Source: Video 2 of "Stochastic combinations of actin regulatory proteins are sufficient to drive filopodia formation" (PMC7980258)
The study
The authors ask how proteins that regulate actin work together to make filopodia, thin finger-like cell protrusions. They image tagged regulators in living Drosophila embryos and in a cell-free system made from frog egg extract, and combine this with mathematical modelling.

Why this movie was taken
It is part of the description of two regulators, Ena and Scar/WAVE, in filopodia of three embryonic tissues. This one shows epidermal leading edge cells during dorsal closure in a late stage 14 embryo. Scar/WAVE (an activator of the Arp2/3 complex) is tagged with mNeonGreen at its own gene (cyan). The membrane marker CD8-mCherry (magenta) is driven by engrailed-Gal4, so only cells expressing that driver are magenta. There is no drug or loss-of-function mutation. Single panel; each frame is a maximum-intensity projection of a laser scanning confocal z-stack (methods: 7–11 planes, 0.5 µm apart), one every 15 s, 40 frames, about 10 min. No clock is printed. Scale bar 10 µm.

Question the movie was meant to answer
Where is Scar/WAVE in relation to the filopodia, particularly their tips, and how does its signal behave over time as the filopodia move?

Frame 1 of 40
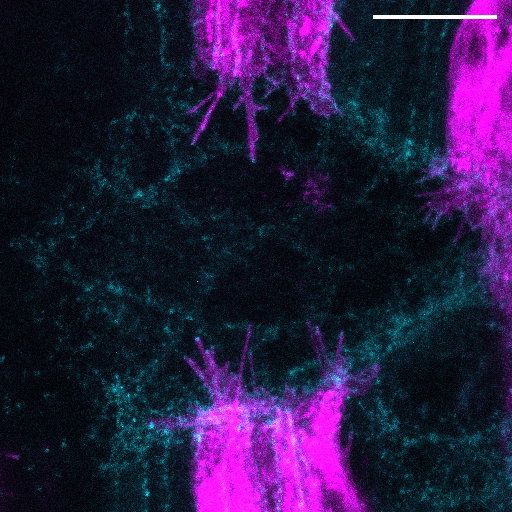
This is the closing back of a fly embryo, where two epidermal sheets are drawn over the amnioserosa, the flat tissue still exposed between them. In dorsal closure generally, amnioserosa contraction and an actomyosin cable at the epidermal edge supply much of the force, while leading edge protrusions help opposing cells find matching partners and zip together. Filopodia are bundles of actin filaments that elongate at their tips, where Ena typically promotes filament growth. Scar/WAVE instead activates Arp2/3 to nucleate branched actin, so the classical expectation puts it at lamellipodia and filopodial bases. The movie tests whether it also occupies tips, and whether it persists there as filopodia move.

Matching engrailed stripes still face each other across roughly 25 µm, so these cells have not met, whereas at one side a third stripe narrows the gap and may be nearer a zippering end. CD8-mCherry shows filopodia up to about 6 µm long, several fanning from shared, broader bases. Endogenous Scar is concentrated along the leading edge, at those bases and at cell borders, and outlines amnioserosa cells too. Small Scar spots also cap some filopodia, most clearly one in the lower stripe, but other tips lack an obvious spot. With Scar in the underlying tissue and the planes projected together, only spots that travel with a tip will be convincing.

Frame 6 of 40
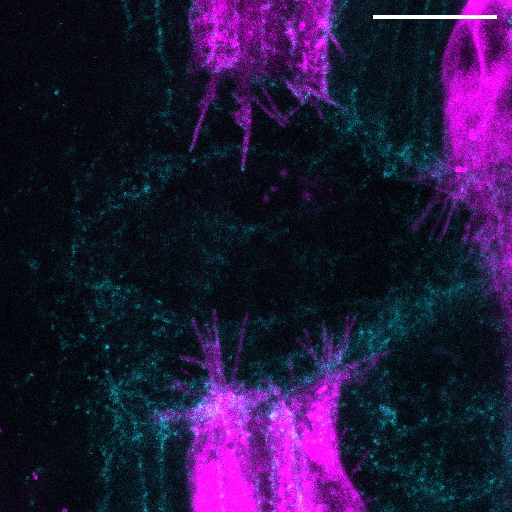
Over about 75 s the leading edge cells remodel their protrusions much faster than the sheets close: the facing stripes have barely advanced. In the lower stripe, one filopodial cluster swings more upright on its shared base while the other fans from two or three filopodia into about five. The third stripe's ragged fringe resolves into separate filopodia about 3–4 µm long. In the upper stripe, a side filopodium grows from near the base of the long central one within a few frames.

Scar at tips looks genuine but variable. A spot stays with the tip of the long upper filopodium as it shifts about 1 µm, which argues against chance overlap with amnioserosa signal. The brightest lower-stripe spot also follows its swinging tip, but fades while the filopodium remains, so strong Scar is apparently not needed to keep a filopodium standing.

Scar also stays enriched at the fan bases, where Arp2/3-branched actin could probably seed new filopodia; this association alone cannot show that.

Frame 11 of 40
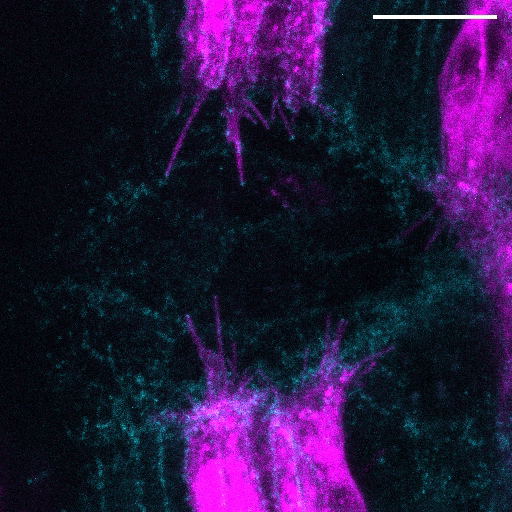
The leading edge cells are now thinning out their filopodia. In the lower stripe, a fan of about five becomes two prominent filopodia rising from a broad, web-like base. A low side filopodium swings upright as neighbours shorten, so bundles probably merge as well as retract. The third stripe also loses filopodia. The tallest lower-stripe filopodium is an exception: it first lengthens by about 1 µm in 45 s, and a modest Scar spot appears at its tip as it grows, then fades as it stalls.

In the upper stripe, one filopodium lengthens by roughly 1 µm as it swings outward. The long central one hardly changes length, and its tip advances mainly with its stripe. Its side filopodium extends, leans along the shaft and is gone within about a minute, absorbed or retracted.

Scar stays on that central tip throughout, so tip Scar can persist without obvious net elongation. Another spot caps a shorter neighbour over the last three frames, moving with it. Spots also sit near the root of the lost side filopodium, compatible with local Arp2/3 activity. At the outward-swinging tip, Scar cannot be separated from amnioserosa signal.

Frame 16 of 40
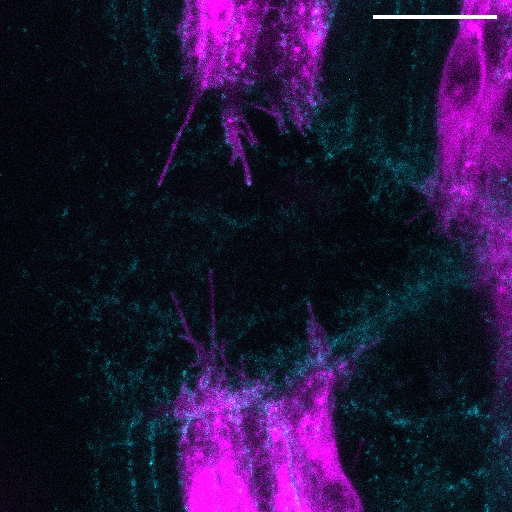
The leading edge cells shift from thinning to renewed elongation and branching. In the lower stripe, the upright filopodium lengthens by about 2 µm, mostly in the last 30 s, with no conspicuous Scar spot at its tip. Its neighbour's tip Scar fades into the surrounding signal while it too reaches farther out. Strong tip Scar is therefore not required for elongation, which probably relies on other tip actin regulators such as Ena or the formin Dia, both known at this leading edge (PMC3992947) but not labelled here. Their shared web frays into short side projections, and a nearby pair collapses into one filopodium on a Scar-rich base.

The upper central filopodium gives the strongest tip evidence: it swings about 2 µm sideways and largely returns, its Scar spot travelling with it. Midway, a second Scar patch about 1 µm behind the tip closes on it and merges within 30 s, leaving the tip brighter. Arp2/3 puncta likewise move both ways along filopodia of spreading mammalian cells (PMC2639383), so tip Scar may be supplied partly from the shaft. Meanwhile short side branches sprout from its lower shaft, where Scar spots sat beforehand, consistent with local Arp2/3 nucleation, though membrane alone cannot show how they form. The third stripe's filopodia shrink to stubs, so the remodelling is local rather than synchronized across the epithelium.

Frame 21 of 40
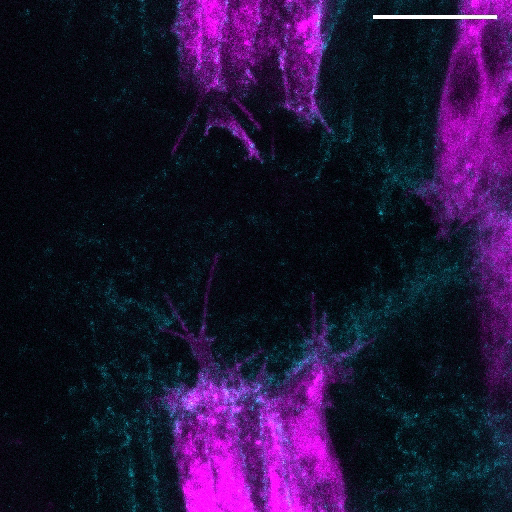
The leading edge cells now diverge: upper-stripe filopodia withdraw while lower-stripe ones keep growing and branching. The upper outer filopodium loses about a third of its length (roughly 2.4 µm), mostly in the last 45 s. The central one also pulls back about 2 µm, but first its shaft and side branches broaden into a blade; its end briefly splays, then narrows into an arched, tapering band. Scar initially stays at its tip, then lies along the broadened distal part. That would fit Arp2/3-branched actin turning a filopodium lamellar, though a slackening bundle drawing in membrane could look similar.

In the lower stripe, the web narrows into a trunk carrying two filopodia; the upright one gains roughly 1 µm, and a new side branch appears late near the fork. Neither that fork nor the growing tip shows strong Scar, so conspicuous accumulation seems unnecessary for either. By contrast, the neighbouring Scar-rich base, recently reduced to one main filopodium, sprouts another beside it, supporting but not proving local seeding.

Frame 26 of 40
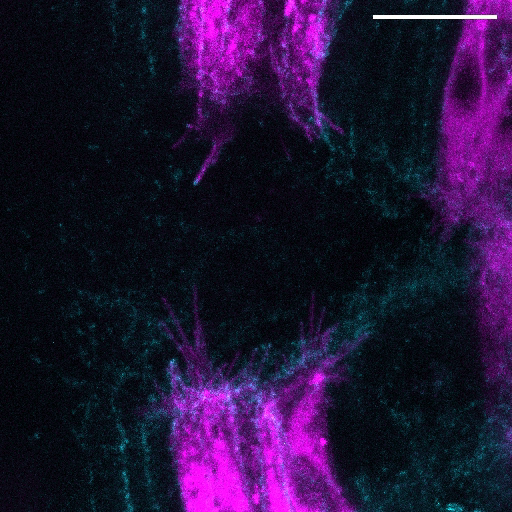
The upper central protrusion turns back from a blade into a filopodium, so its broadening was a reversible remodelling rather than a lasting switch to a lamella. The blade narrows, briefly crumples with side lobes (perhaps exaggerated by movement between planes), then resolves within about 15 s into a straight shaft. Its tip swings roughly 5 µm sideways and ends nearly 2 µm farther out. Scar condenses from patches along the blade to a tip spot, spreads and dims to about half during the crumpling, and is back as a bright tip spot 15 s later, following the swing. Scar can therefore be rebuilt at a tip as quickly as the protrusion changes shape, though its function there remains open.

Lower-stripe cells reverse their growth: the upright filopodium's tip falls back about 2.5 µm without a strong Scar spot, while its trunk opens into a fan of about four filopodia, probably by bundles unzipping or new branching near the base. Between the clusters, short projections multiply along the Scar-rich edge, and a new stub at the stripe's corner carries bright Scar at its end. These fit local Arp2/3-driven initiation, with Scar sometimes accompanying the emerging tip.

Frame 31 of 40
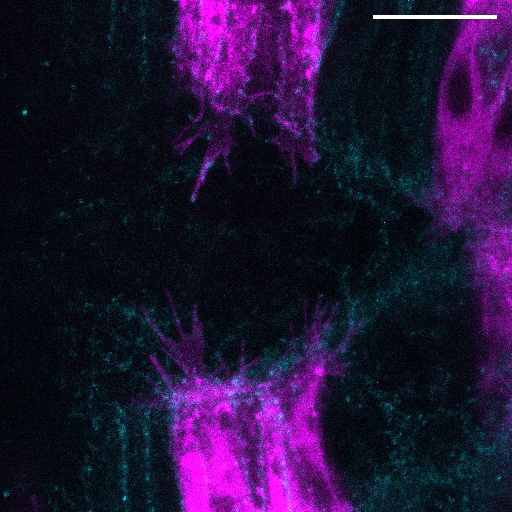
The leading edge cells move membrane between filopodia and webs while tip Scar dims. In the lower stripe, the Scar-capped stub at the corner lengthens by about 1 µm and leans outward as a slender filopodium. Its bright cap fades gradually, to about half in 45 s and nearly gone by 75 s. Scar may therefore mark early growth there and then disperse, though one filopodium cannot establish that sequence.

Beside it, the upright filopodium shortens by about 2.5 µm over 45 s, broadens into a blunt web, then puts out a thin tip about 1 µm long in the last 15 s. Neither web nor new tip carries strong Scar, so broadening does not need conspicuous accumulation; membrane from the shortening bundle may simply spread between its neighbours.

The upper central filopodium advances roughly 1.4 µm. Its tip Scar stays bright for 30 s, then drops abruptly by about half and only partly recovers, while patches appear along its shaft, where amnioserosa signal also crosses. Its base widens and sprouts side branches, compatible with Arp2/3 activity. Opposing filopodia still do not touch, so this remains searching rather than zippering.

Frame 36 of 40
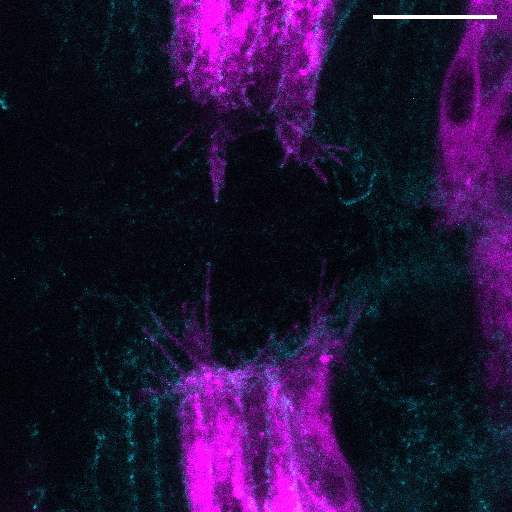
Leading edge cells switch back to elongation in the lower stripe. The thin tip that emerged from the web becomes a straight filopodium, gaining about 3.5 µm in 75 s, while one at the opposite corner gains nearly 3 µm. The former web is therefore a stage from which a filopodium can regrow, probably through sustained barbed-end polymerization. Scar cannot be told from background at the opposite-corner tip; on the straight filopodium a modest tip spot appears only in the last 30 s, after most of the growth, so strong tip Scar again seems unnecessary. The corner filopodium that lost its cap also continues lengthening.

The upper central filopodium swings almost 2 µm without advancing. Its side branches disappear as its shaft broadens into a tapering blade, perhaps by merging. Tip Scar falls by about half for 30 s and is distinct again by the end of the interval: it fluctuates rather than simply declining. The cluster at the stripe's other corner fans sideways toward a newly visible Scar arc lacking CD8-mCherry, possibly an unlabelled neighbour's or amnioserosa cell's edge.

Opposing central tips are now about 5 µm apart but still have not met.

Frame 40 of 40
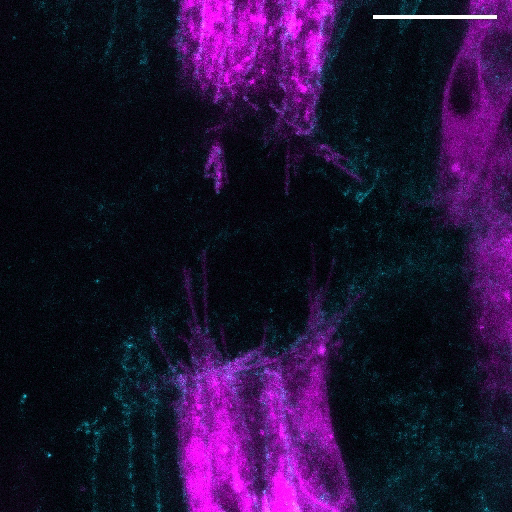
The leading edge cells end the movie still searching. In the lower stripe, a stub beside the straight filopodium shoots out as a kinked filopodium that crosses its neighbour, then straightens alongside it. It gains nearly 3 µm, almost all within 30 s, and the pair then stays parallel, with no lasting Scar spot on the new tip. In the upper stripe, the fan facing the Scar arc gathers into a narrow bundle and reaches about 3 µm sideways, while a side filopodium lengthens by about 2 µm.

The arc ahead of that bundle folds into a tight V, and another Scar outline beside the lower stripe also draws in. This mobility favours protrusive edges of CD8-mCherry-negative epidermal neighbours. The bundle comes within about 1 µm of the V, but projection cannot establish contact.

The upper central blade briefly advances, then falls back about 1 µm into a looped, patchily Scar-marked remnant, perhaps buckling; its faint base may have left the imaged planes. Opposing tips come within about 4 µm, then end nearly 5 µm apart.

Overall, Scar can travel with filopodial tips, but its conspicuous accumulation is intermittent and does not reliably predict elongation.

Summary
Dorsal closure brings two epidermal sheets together, and their leading edge cells search the gap with filopodia. Ena typically promotes elongation at filopodial tips, whereas Scar activates Arp2/3 to make branched actin. Over 9 min 45 s the facing engrailed stripes narrowed their gap only modestly, from about 25 to roughly 21 µm, while their filopodia remodelled within tens of seconds.

Lower-stripe filopodia fanned out by 1:15, thinned by 2:30, then elongated and branched until 5:00. The tallest shortened by 6:15 and broadened into a web by 7:30, which had regrown a straight filopodium by 8:45; a second then shot out beside it within 30 s. The upper central filopodium became a blade around 5:00, reformed a filopodium by 6:15, broadened again by 8:45 and ended as a looped remnant.

Scar stayed along the leading edge and filopodial bases, and visited some tips. Opposing tips came from about 13 µm to about 4 µm apart at closest without meeting, so the movie shows searching, not zippering.

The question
Partly answered. Scar is enriched at the leading edge and filopodial bases (clear in frames 1 and 11), and it also occupies some tips. The best evidence is the upper central filopodium, whose spot travelled with its tip across frames 6–16, gained a patch that merged from the shaft (frames 13–15), and re-formed after a shape change (frames 24–25). Tip Scar is intermittent: it faded on a standing filopodium by frame 6, and on the upper filopodium it dropped abruptly at frames 29 and 34–35, recovering each time. Steep elongation occurred without a strong spot (frames 14–16 and 31–34), yet modest spots did accompany the tallest lower filopodium as it grew (frames 8–9 and 35–36). Strong tip Scar therefore does not reliably predict growth. Weak Scar, out-of-plane tips, a loss of about a third of the Scar-channel signal over the movie (probably bleaching) and overlapping amnioserosa signal prevent firm rules, and function was not tested.

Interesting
1. Filopodia and broader blades or webs interconvert within about a minute. Bundled and branched actin may exchange, or slack membrane may spread between bundles; in the companion fascin movie, broad veils contain fascin-rich rods, so bundles could persist inside a blade. The shape change is clear and the mechanism uncertain. Imaging F-actin, fascin and Scar together, with acute Arp2/3 inhibition, would separate these.

2. The two main lower-stripe clusters persist near the same edge sites while individual filopodia turn over. Stable Scar-rich bases could repeatedly seed filopodia, or cell junctions, where Ena accumulates at the leading edge (PMC7665897), could fix their position. I am fairly confident of the persistence but not the cause. Junction and Arp2/3 markers, with local optogenetic Scar activation or depletion, would test it.

3. A Scar arc lacking CD8-mCherry folds into a V as an upper-stripe filopodial bundle approaches (frames 36–40). It may be a neighbour's protrusive edge responding to contact or moving independently. My confidence is low, from one event in projection. Labelling all membranes, imaging in 3D and ablating the bundle would test this.

